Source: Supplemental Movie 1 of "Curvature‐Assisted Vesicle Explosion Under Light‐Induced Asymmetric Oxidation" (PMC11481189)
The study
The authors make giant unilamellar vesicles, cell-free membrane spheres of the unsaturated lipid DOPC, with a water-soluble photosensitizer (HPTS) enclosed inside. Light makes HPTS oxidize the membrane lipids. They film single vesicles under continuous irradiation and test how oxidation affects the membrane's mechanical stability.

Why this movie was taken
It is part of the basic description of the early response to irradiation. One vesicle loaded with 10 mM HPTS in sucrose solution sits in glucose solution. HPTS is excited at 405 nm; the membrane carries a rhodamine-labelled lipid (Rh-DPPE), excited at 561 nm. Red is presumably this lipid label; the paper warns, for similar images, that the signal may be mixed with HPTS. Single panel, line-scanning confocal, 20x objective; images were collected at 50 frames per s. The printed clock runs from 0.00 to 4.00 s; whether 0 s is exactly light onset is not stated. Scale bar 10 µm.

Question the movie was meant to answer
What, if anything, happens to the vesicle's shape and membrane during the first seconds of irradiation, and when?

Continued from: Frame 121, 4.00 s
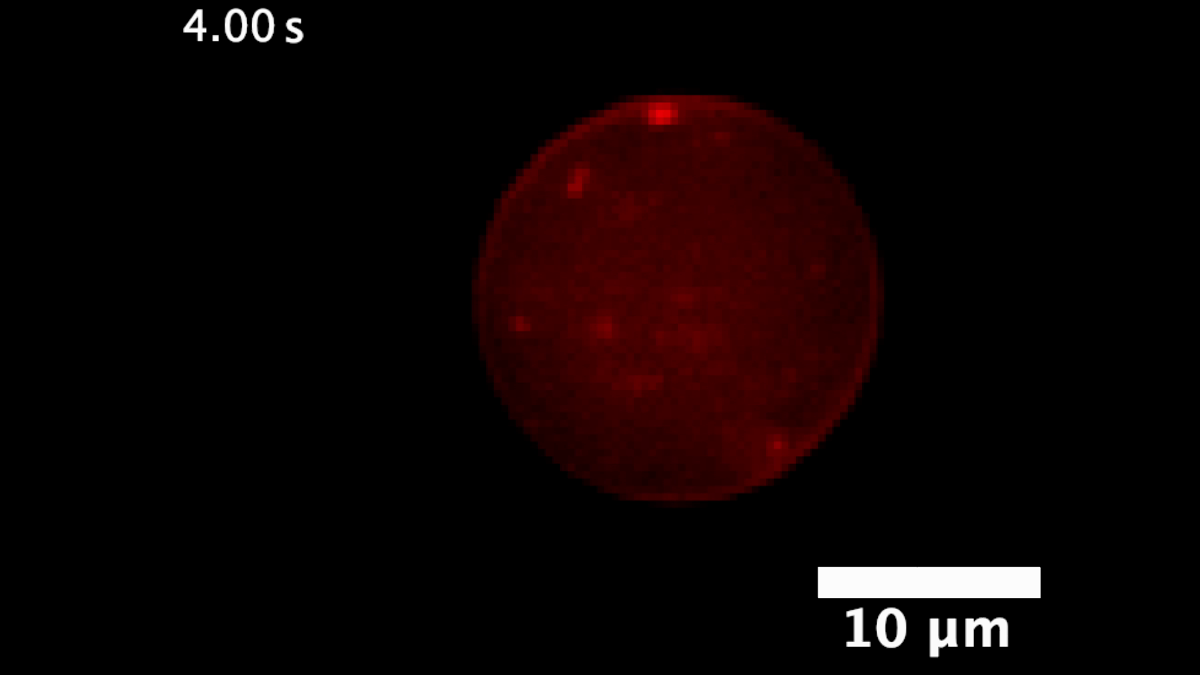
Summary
This cell-free vesicle is a fluid DOPC bilayer around sucrose and HPTS. Its volume is nearly fixed over seconds, so small changes in membrane area, or in available slack, can alter its shape. At 0.00 s it is closed, nearly spherical and about 18.5 µm across. By 0.04 s its lumen saturates, most likely as 405 nm light begins exciting HPTS, whose emission leaks into the lipid channel. HPTS then fades throughout the lumen, probably by bleaching.

From about 0.3 to 0.5 s the vesicle leaves the sphere and becomes a growing oval: two opposite flanks flatten together while the long axis hardly turns. Elongation is about 3% at 0.56 s, peaks near 8% at about 1.26 s, halves by 1.54 s and is gone by about 1.9 s. The vesicle then stays round to within 1 to 2%, and closed, to 4.00 s. A plausible sequence is that hydroperoxides first enlarge lipid area, then submicron folding or budding, or a tiny volume gain, removes the slack. The movie measures neither chemistry nor tension. Bright lipid structures, several present before the fluorescence jump, wander within the outline.

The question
The movie answers the what and when, but not the cause. The vesicle makes one transient departure from a sphere lasting about a second and a half, at the scale of the whole vesicle with little finer rippling, then returns to its original shape by about 1.9 s. The frames at 2.04, 3.04 and 4.00 s show that round state, with no rupture, visible large pore or clear volume loss. If irradiation began between 0.00 and 0.04 s, these clocks approximate exposure time.

The deformation is small: about 0.1% excess area at the peak if the vesicle is an elongated spheroid, so a volume gain of about 0.15% would be enough to erase it. Saturation hides the rim early on, although the outline remains measurable. A single slow thermal swing of a slightly slack membrane could look the same. This vesicle has no unirradiated control, and two other irradiated vesicles in the study show no comparable diagonal elongation in their first five seconds, though glare there could hide other orientations. Oxidation as the cause, and a later rise in tension, are therefore not established.

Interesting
1. HPTS fades strongly within four seconds, at a nearly constant fractional rate of a little under half per second. Bleaching could make oxidation self-limiting, so the later quiet may partly reflect a falling dose. I am fairly confident of bleaching, but not of this consequence. Measuring oxidation products over time, HPTS recovery after a dark interval, and an external leakage tracer would separate bleaching from leakage.

2. A diffuse lipid-rich patch near the lower rim at 0.00 s seems to reappear there, fainter, at 3.04 and 4.00 s. It may be a fold or attached vesicle that supplies or absorbs membrane area. Confidence is low. Fast z-stacks, and bleaching the patch to test lipid exchange with the rim, would show whether it is continuous with the membrane.

3. The top spot stays beside the rim while moving along it, whereas central spots wander more freely. It may be membrane-attached. Confidence is moderate for the confinement and low for attachment. Three-dimensional tracking, with and without 405 nm light, could test this and whether oxidation alters its mobility.

